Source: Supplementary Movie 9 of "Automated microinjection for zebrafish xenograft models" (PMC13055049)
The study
The authors build a robot that injects substances or human cancer cells into anaesthetised zebrafish larvae, mainly 2 days post-fertilization, lying at random on agarose, and test it in several laboratories.

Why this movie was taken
It demonstrates the semi-automated mode at the duct of Cuvier (DoC), a broad vein on the yolk sac that carries blood to the heart. The robot finds a larva and brings the needle to the site; the user then takes over by touchscreen. The text links this movie to MDA-MB-231 human breast cancer cells, for which the chosen site is the border of the yolk. It is a screen recording: a camera view inside the control interface, with buttons for moving the stage and needle, needle rotation, injection (drop) and macro ("m"). The plate is scanned with a bottom camera (0.5× lens); detail comes from a top camera (10× lens). The software can overlay blood flow in red. No fluorescence readout is described. A label gives an injection count, pressure and pulse time (500 hPa, 1000 ms). Larval line, time scale and the boxed number at top left are not explained; no scale bar.

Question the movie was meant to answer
Where does the needle go under user control, and what happens to the injected material at each pulse?

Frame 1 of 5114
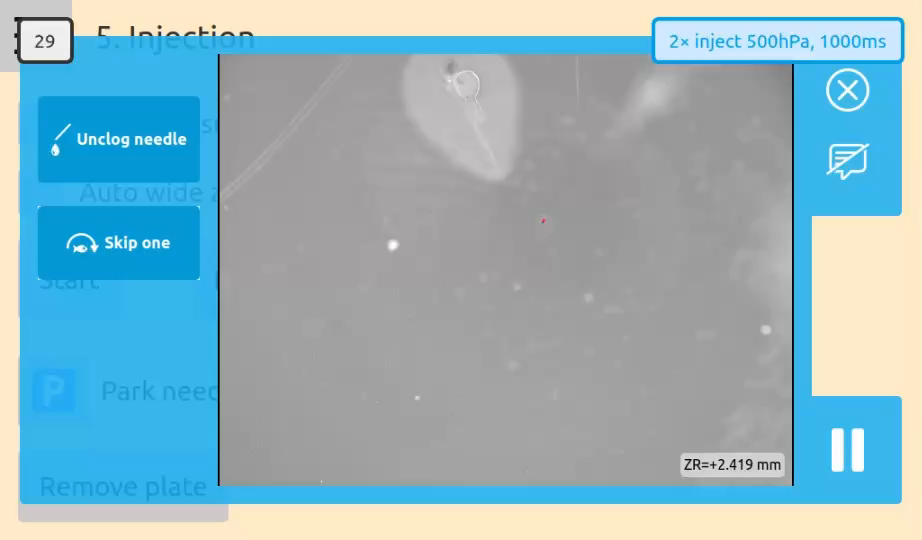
The system is a living zebrafish larva, about two days old by the study's design, used as host for injected material, probably human MDA-MB-231 breast cancer cells. At this age its heart already drives a closed circulation. Venous blood returns through the paired ducts of Cuvier, broad, thin-walled veins that cross the yolk surface to the heart's inflow. In other work, MDA-MB-231 cells injected into this vein at two days spread at once through the vasculature [PMC3978640], whereas cells that miss the vein would stay in the yolk or in the space around it. The experiment therefore tests whether a user-guided needle reaches the yolk border, and whether each 500 hPa, 1000 ms pulse delivers material into flowing blood.

For now, one larva lies in a small pool of liquid on the agarose: the dark spot is probably an eye, the rounded outline beside it the yolk, and the thin extension the trunk and tail. The lingering label reports two pulses already given, so this may be the previous host rather than the next one, and an injury too small to see cannot be excluded. No needle is recognisable at the larva and no material is being released. At this magnification neither heartbeat nor duct can be resolved, and the lone speck is a fixed aiming mark that reports no blood flow.

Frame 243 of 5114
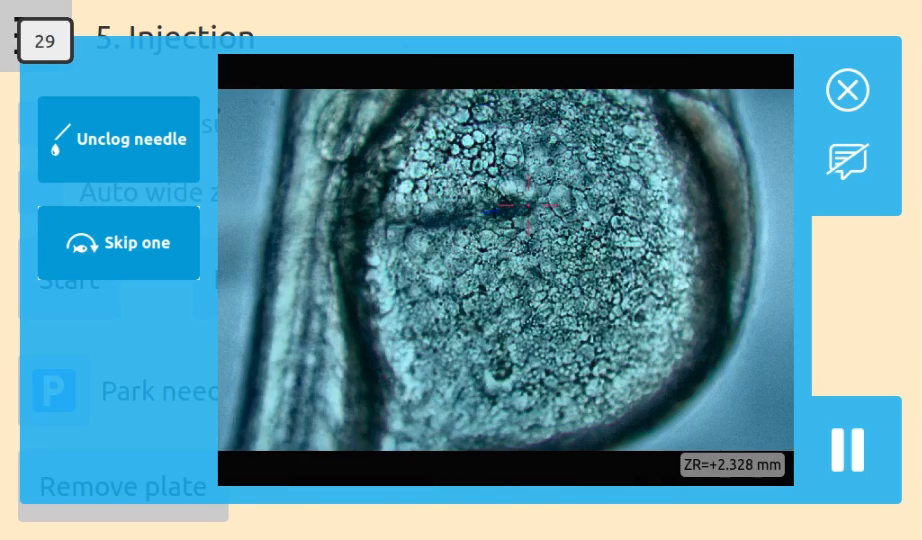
The larva now shows the anatomy that decides where injected cells would go. Its yolk is a single large cell packed with globules of stored protein and lipid, which feed the embryo before it can eat, and these give the rounded body its cobbled look. Beside it run the long bands of the trunk, with an oval structure at their edge, perhaps the pectoral fin bud. On the far side of the yolk, a brownish crescent hugs the border. It probably belongs to the duct of Cuvier or the neighbouring heart region, the tint suggesting red blood cells, though flow is not resolved here.

The needle reaches across from the trunk side and ends over mid-yolk, well short of that crescent. Its blurred outline, with no dent or leak at the yolk surface, suggests it is still above the larva. Material released into the yolk would lie outside the circulation, so the needle probably still has to move to the border. No injection is visible, and the late gain in contrast reflects imaging.

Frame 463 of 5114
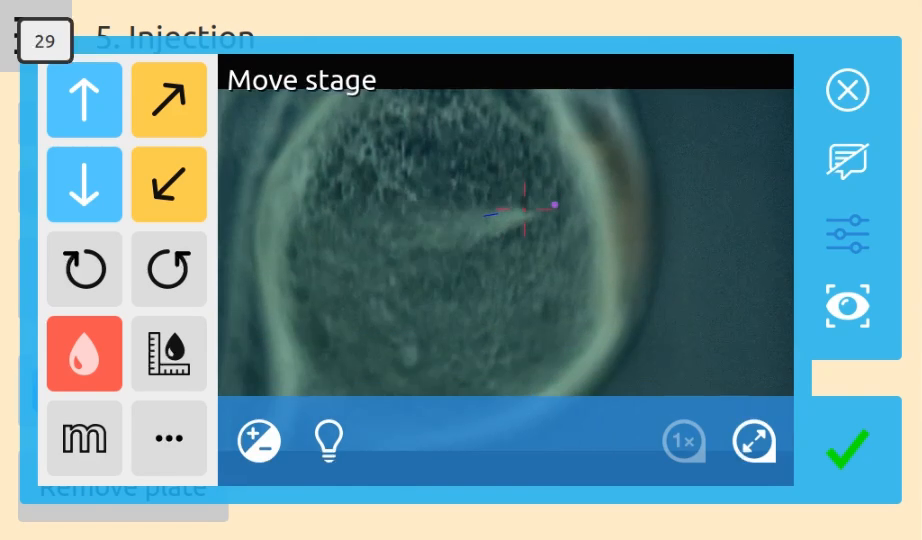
The larva's yolk border and tinted crescent are being brought to the needle, because only a vein at this edge would give injected cells a route into the circulation. Control has passed to the user, and the tip, previously over mid-yolk, now lies near the far margin, just inside the border that carries the brownish crescent. The last stage move slides the yolk along its edge, so the tip faces the middle of the crescent rather than its end. That tint still fits pooled or flowing red cells in the duct of Cuvier or heart region, but no moving cells are resolved.

The needle was lowered slightly during an automatic touch step, probably to find a surface. Even so, the yolk outline stays smooth, with no dent, tear or escaping globules, so puncture is not evident. The globules' changed contrast and blur follow lighting and focus, not yolk damage. No material is seen leaving the tip.

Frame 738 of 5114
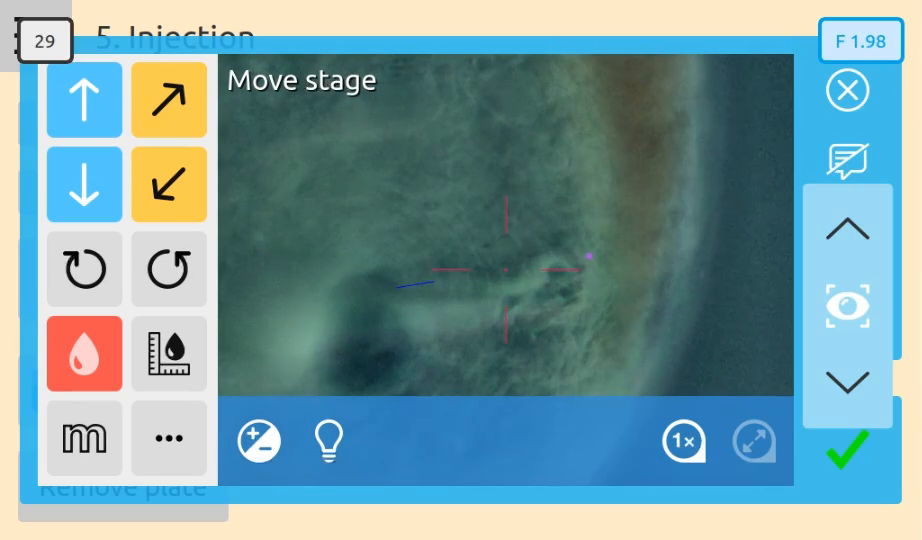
The yolk's thin covering now yields to the needle, and the tip has probably entered the larva. As the needle is lowered, a small dark dimple forms at the tip. It deepens during the stepwise advance, as expected if the elastic skin and the yolk surface beneath it stretch before breaking. The pit then stops following the tip and stays behind on the trunk side, with the shaft continuing beyond it toward the crescent. That separation suggests puncture, although the exact moment of breakthrough is not resolved and part of the shift may be the yolk springing back.

Wrinkled tissue around the tip is probably yolk or its covering displaced by the needle. In focus, the crescent appears granular and brownish behind a thin outer membrane, strengthening the case for crowded red cells in the duct of Cuvier region. The tip lies at its inner edge, but entry into the vein cannot be confirmed. No injected material or escaping yolk is evident.

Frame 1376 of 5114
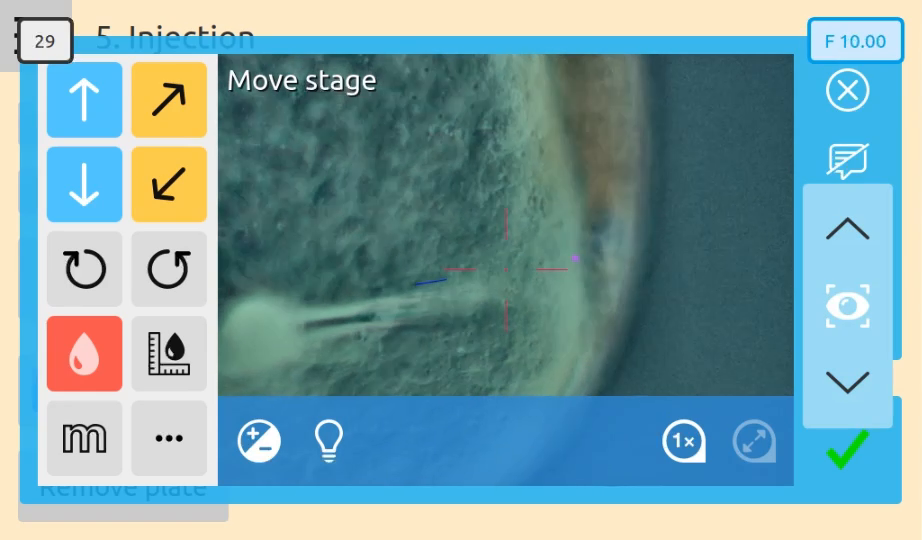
The blood-filled space at the yolk border appears to be receiving injected fluid, though only after the needle tip is eased back. At first the needle is pushed a further 11 steps of 0.010 mm toward the crescent and a pulse is given while the tissue is still puckered; the crescent shows no obvious response. The needle is then backed out in 0.010 mm steps, pulses and single outward steps alternating, and the dark pit around the shaft fades as the stretched covering relaxes.

During these pulses the crescent's tapered end fills and its brown becomes paler, as expected if fluid spreads crowded red cells apart inside a distensible vein such as the duct of Cuvier; gradual loss of focus adds to the paling. The red cells change arrangement from moment to moment, and the yolk edge beside them shifts back and forth while the outer membrane stays still. The heartbeat therefore probably still reaches this blood, although the direction of any net flow is not resolved.

Late in the series a pale patch appears abruptly beside the tip, before any refocusing, cutting the main brown mass off from a fainter brown zone beyond. It is probably injected suspension displacing blood, though individual cancer cells are not resolved. Delivery into the vein is therefore likelier than into yolk, but downstream transport is not shown.

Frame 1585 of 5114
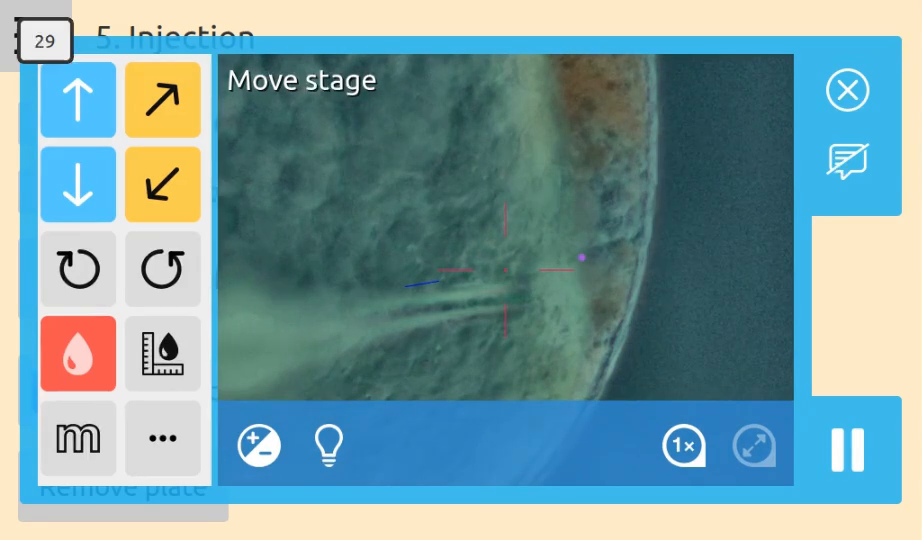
The injected suspension is probably pushing blood along the space at the yolk border and collecting there as a local pool. Once refocused, the pale patch proves to be more than blur, lying between the main brown mass and a smaller pocket of blood. After the first new pulse, the main brown mass draws back from the tip, its sharp edge becomes mottled, and the outer membrane bows slightly outward. The second pulse lengthens the patch a little, while the smaller blood pocket beyond it stays put.

Added volume in a distensible vein would explain this displacement with partial mixing. Between pulses the patch and the small pocket keep their pattern, yet the red cells in the main mass keep rearranging. Blood is therefore probably still stirred by the heartbeat on one side, while the injected pool itself is not being cleared; it may plug the vein locally. Injection beside the vein, compressing it, could look similar. The patch's mottling could include cancer cells, but none is resolved, and nothing visibly travels toward the heart or leaks out.

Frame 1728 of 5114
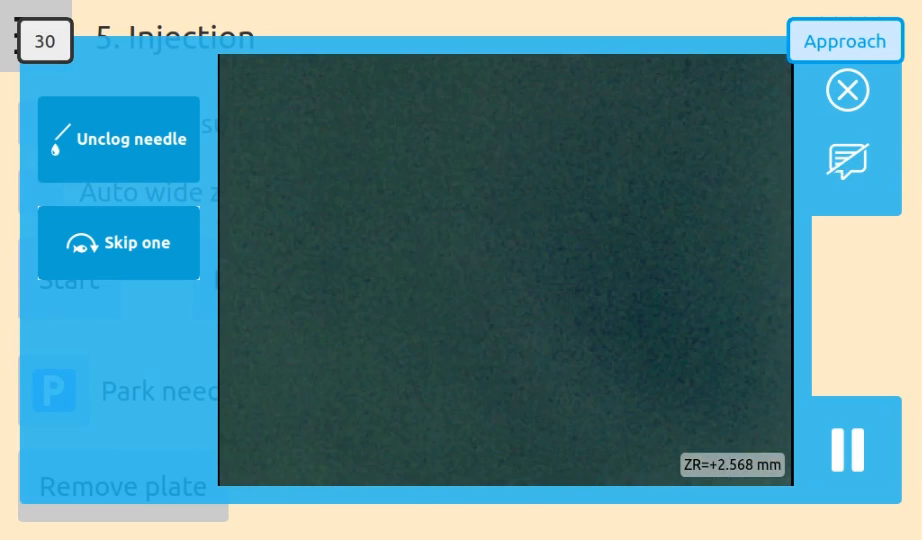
The first larva's response is no longer being followed: the robot has left it and is preparing for another host, so whether the injected pool mixed into the blood, cleared toward the heart or leaked out remains unknown. Just after the close-up ends, the larva lies in the same liquid pool and pose as before its injection, with its yolk on one side of the trunk. Its yolk has not grossly collapsed, although a small leak or stalled circulation would be invisible at this magnification.

After a stretch of bare agarose, a larva in a different pose appears, probably a separate animal with its yolk still rounded. The boxed number rises from 29 to 30, so it may count larvae. During automatic positioning, the needle comes into view with no obvious tissue or droplet at its tip, though that does not show whether cells have clogged it. Now, during the approach, neither larva nor vessel is resolved, and no new puncture or injection is evident.

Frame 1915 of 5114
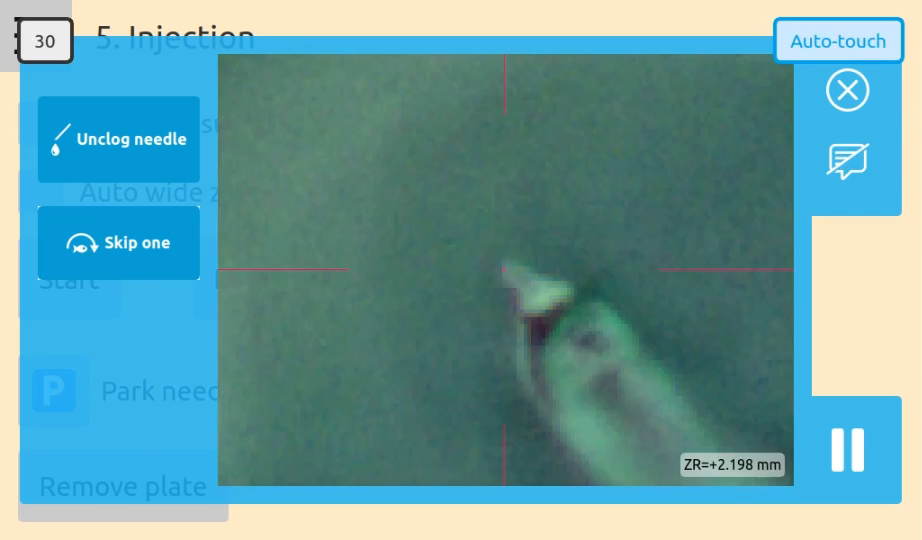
The second larva now offers a fresh, apparently intact yolk. An oval vesicle with two dark bodies beside it is almost certainly the ear, its paired otoliths being the mineral grains used for balance and hearing. This marks the head end, so the yolk's broad part lies toward the heart and its narrowing part leads into the yolk extension beneath the trunk. The coarse texture that emerges beforehand probably comes from the yolk's globules as focus searches through the larva, not from tissue movement.

A thin covering follows the outer yolk margin, where the duct of Cuvier would be expected to cross toward the heart, but no blood-filled channel is clear. The aim point lies over yolk nearer the trunk, so an injection there could miss the circulation. In the current close view, the needle is sharp while tissue beneath is blurred, suggesting it is still above the skin. The pale shape at its tip could be a reflection or clinging material; no dent, puncture or release is visible.

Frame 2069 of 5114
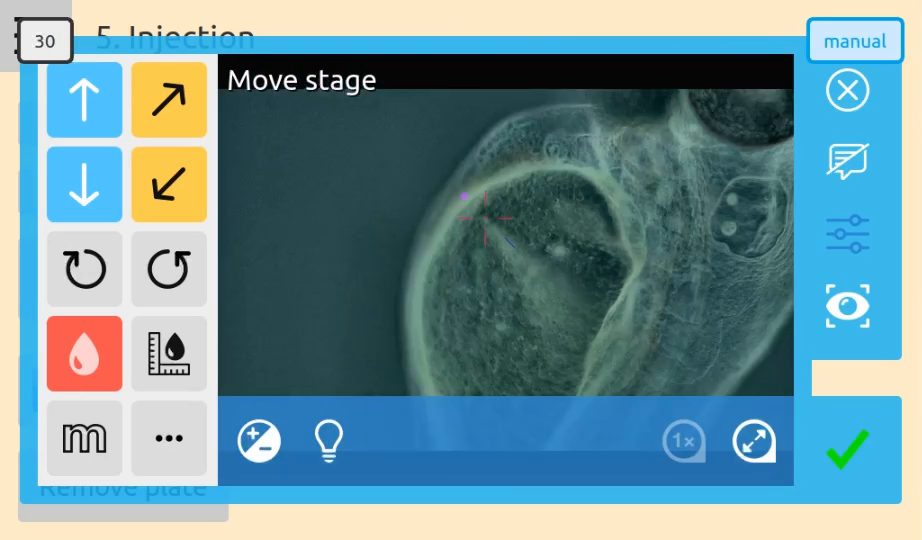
The second larva's vessel region is now within reach of the needle, but its skin and yolk appear unbroken. The eye and the ear, with its otoliths, fix the head end, so the needle reaches across from the trunk side to the head-facing outer part of the yolk. There a thin membrane stands off the yolk, enclosing a space that probably belongs to the pericardium and the heart's inflow, where the duct of Cuvier should empty. A faint brown tint in this gap could be a thin layer of red cells, much sparser than in the first larva, so the vein is probably less engorged here. No flow is resolved.

The needle descends about 0.14 mm before the user takes over, and its tip, earlier over yolk nearer the trunk, now ends just inside the outer border. With no dimple and globules undisturbed beneath the blurred shaft, the needle is probably still above the skin or barely touching it. No material is released.

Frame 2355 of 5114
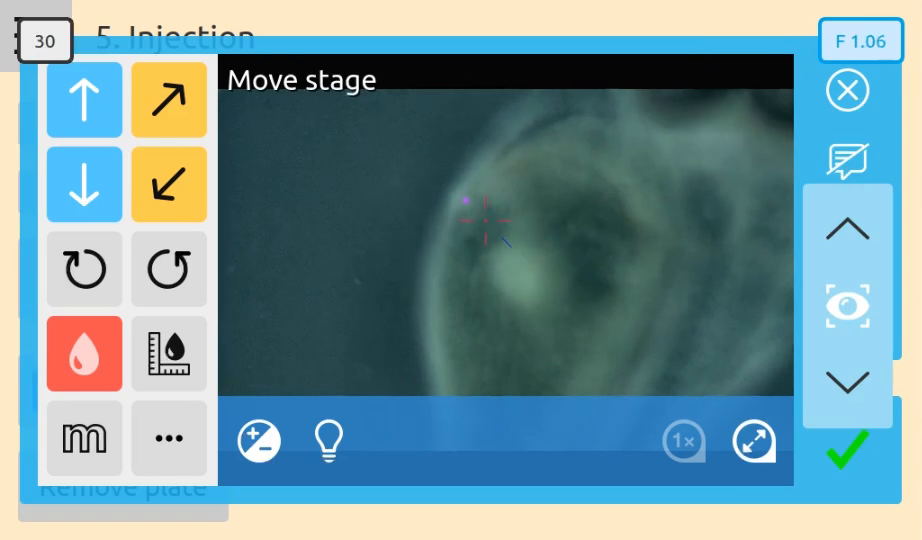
The second larva's yolk covering resists the needle, then probably gives way. The stage first shifts the larva so that the tip lies closer to the outer yolk border. As the needle is lowered in 0.010 mm steps, a dark dimple forms in the previously smooth surface. The pit stays with the tip during the inward steps, and the border seems to be pushed slightly outward, as expected if intact skin is stretching elastically. By the end, the pit has left the tip, the border has shifted back toward the trunk, and a bright spot lies behind the tip. As in the first larva, this fits the covering slipping back along the shaft after breakthrough. The bright spot is probably the dent or entry site out of focus, not injected material.

Before the dimple forms, brown tint, probably red cells, shows at the head-facing yolk border and beside the trunk, but no blood-filled channel is clear at the tip. Entry into the duct of Cuvier is therefore unproven, and no pulse is evident.

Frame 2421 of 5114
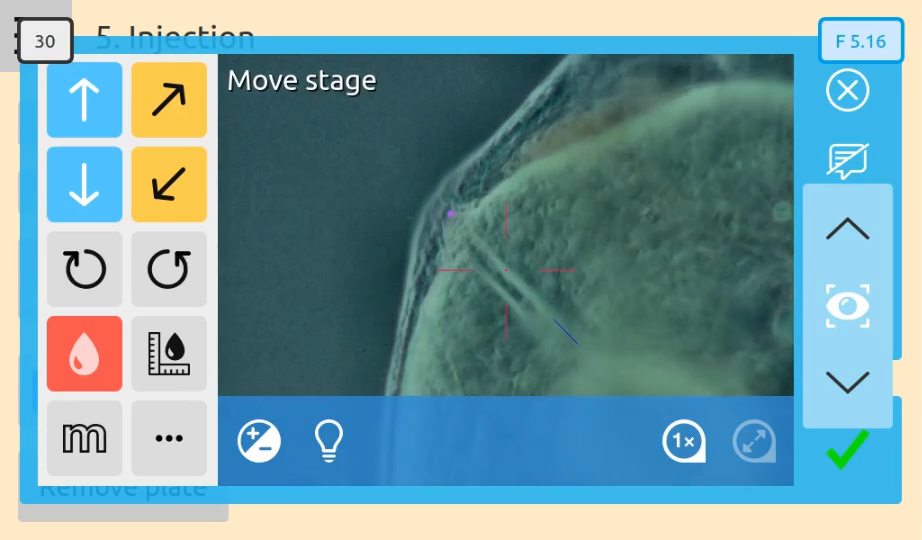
The second larva's outer covering is now probably stretched from within, because the needle lies inside the animal with its tip pressed against the yolk border. The shaft and the yolk globules come sharp in the same focal plane, which strengthens the case for puncture. The double-layered outer membrane bends into a corner at the tip, as expected if elastic skin is being tented outward rather than dented. The bright spot stays blurred on the trunk side as focus moves to the tip, so it still fits a dent or entry site at another depth.

A brown, granular crescent between yolk and membrane on the head-facing side tapers close to the tip. This updates my last note, which saw no clear channel there: crowded red cells probably fill the duct of Cuvier or heart inflow. A rounded, faintly brown structure between yolk and eyes may be the heart, but no beat or flow is resolved. Whether the tip is inside the vein remains unproven, and no material is seen leaving it.

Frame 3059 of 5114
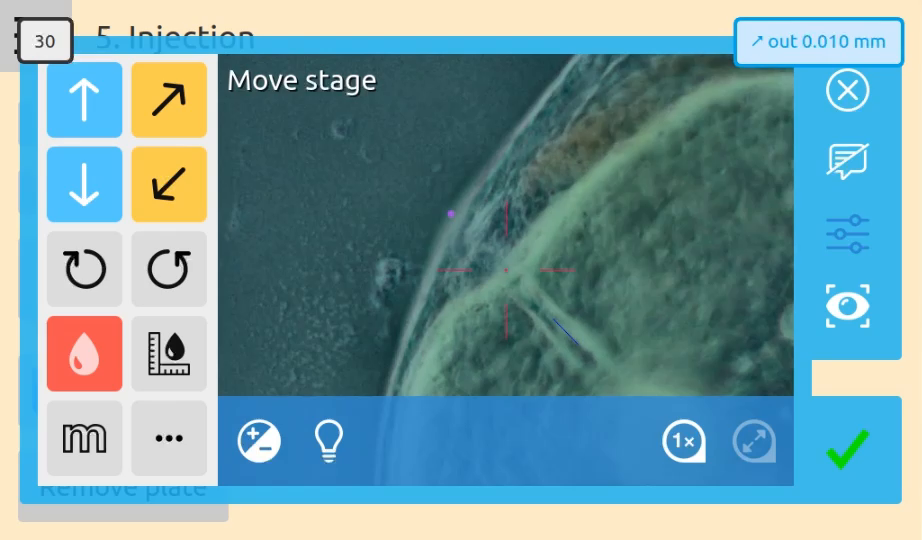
Injected fluid is probably opening a pocket between the second larva's yolk and skin, displacing blood along the border, but only once the tip has been freed. The first two pulses, given with the tip still tenting the membrane, produce almost no pocket. Four outward steps of 0.010 mm with further pulses between them let the membrane's corner relax into a smoother curve. In the next series, whose count reaches six, the gap beside the tip suddenly widens between the second and fourth pulses and fills with pale, mottled material. The brown crescent's taper becomes a blunt, thicker end farther away, and the yolk surface is notched at the tip, probably by pressure from the pocket and drag from the withdrawing needle. Tissue pressed against the tip may have blocked its opening, although a temporary clog would look similar.

The injected material and blood mix little. Even so, the brown band keeps changing between pulses while the needle stays fixed, so its red cells are probably still stirred by the heartbeat; net flow is not resolved. Delivery could be into the duct of Cuvier or into tissue space beside it. Blurred granular clumps appear outside the skin before the pocket opens and sharpen later as focus shifts. They could be suspension escaping where the tip tented the skin, or material already settled there. Neither intact cancer cells nor transport toward the heart is resolved.

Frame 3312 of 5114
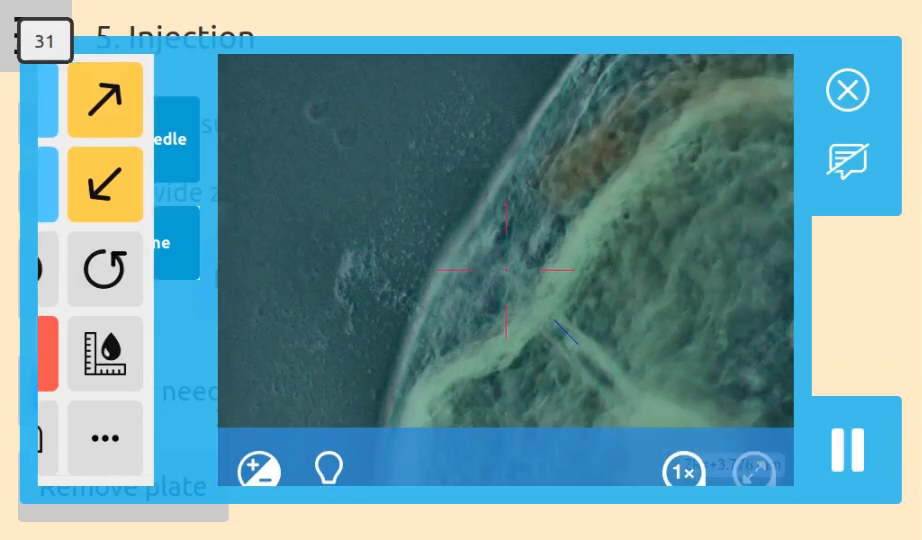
The second larva's yolk is giving way as injected suspension enlarges the pocket between it and the skin. After a further outward step, the widening is modest through two pulses. Another outward step then shifts the border toward the trunk, and the next two pulses bring the clearest growth, bending the yolk from a notch into a broad hollow. The outer skin barely bulges, so the soft yolk probably absorbs most of the added volume. Withdrawal contributes, but the yolk keeps receding after the step, which favours pressure as the main cause.

Pale, mottled material with darker gaps fills the pocket and persists as the injection step ends. The brown blood mass beyond it becomes blunter, more sharply bounded and distinctly thicker, as the yolk retreats beneath it too. Its red cells change arrangement at every look, while the pocket near the tip is nearly still before the last pulses, so the blood is not simply stagnant although little of it mixes with the pool. This fits a duct of Cuvier distended and partly plugged by the bolus, or fluid in a separate space pressing on the vein; neither demonstrates transport into the circulation. The clump outside the skin loosens and spreads. Leakage is possible, but focus and tissue shifts with each needle step also contribute. Individual cancer cells remain unresolved.

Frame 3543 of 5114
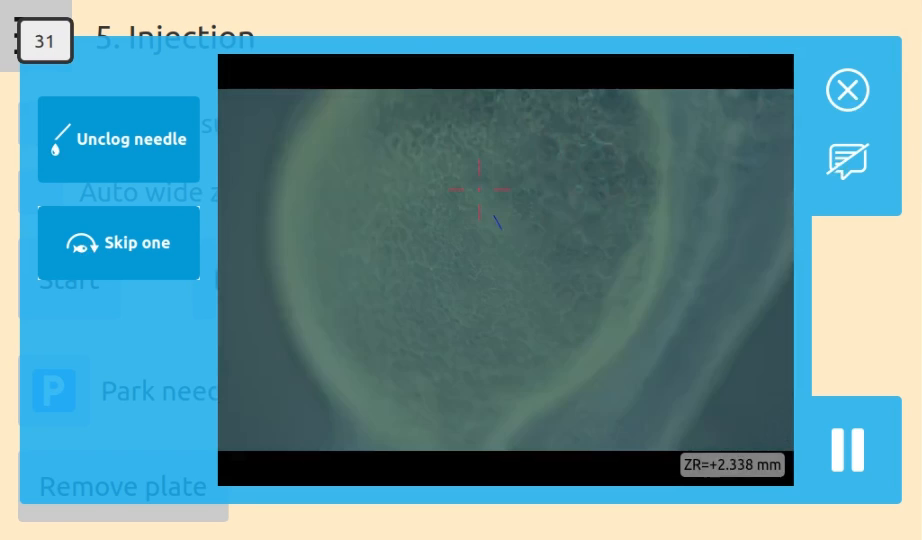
A probably new, third larva now presents an intact-looking yolk, while the second larva's outcome is lost: whether its pocket drained, leaked further or reached the circulation was not followed. The present animal's yolk margin is smoothly rounded, without the injection hollow seen before, which supports a different host. Globules give its surface an even, cobbled texture. The yolk narrows at one end, probably into the yolk extension beneath the trunk, whose bands run alongside. The head and heart should therefore lie beyond the broad end, mostly out of view.

The aim mark sits over yolk, away from the outer border where the duct of Cuvier would be expected, so material released there would probably miss the bloodstream. No brown, blood-filled space is recognisable, though the blurred margin could hide one. Before the approach, the needle shows a faint haze at its tip, perhaps defocus or clinging material; clogging cannot be judged. No needle contact, dent or release is visible yet.

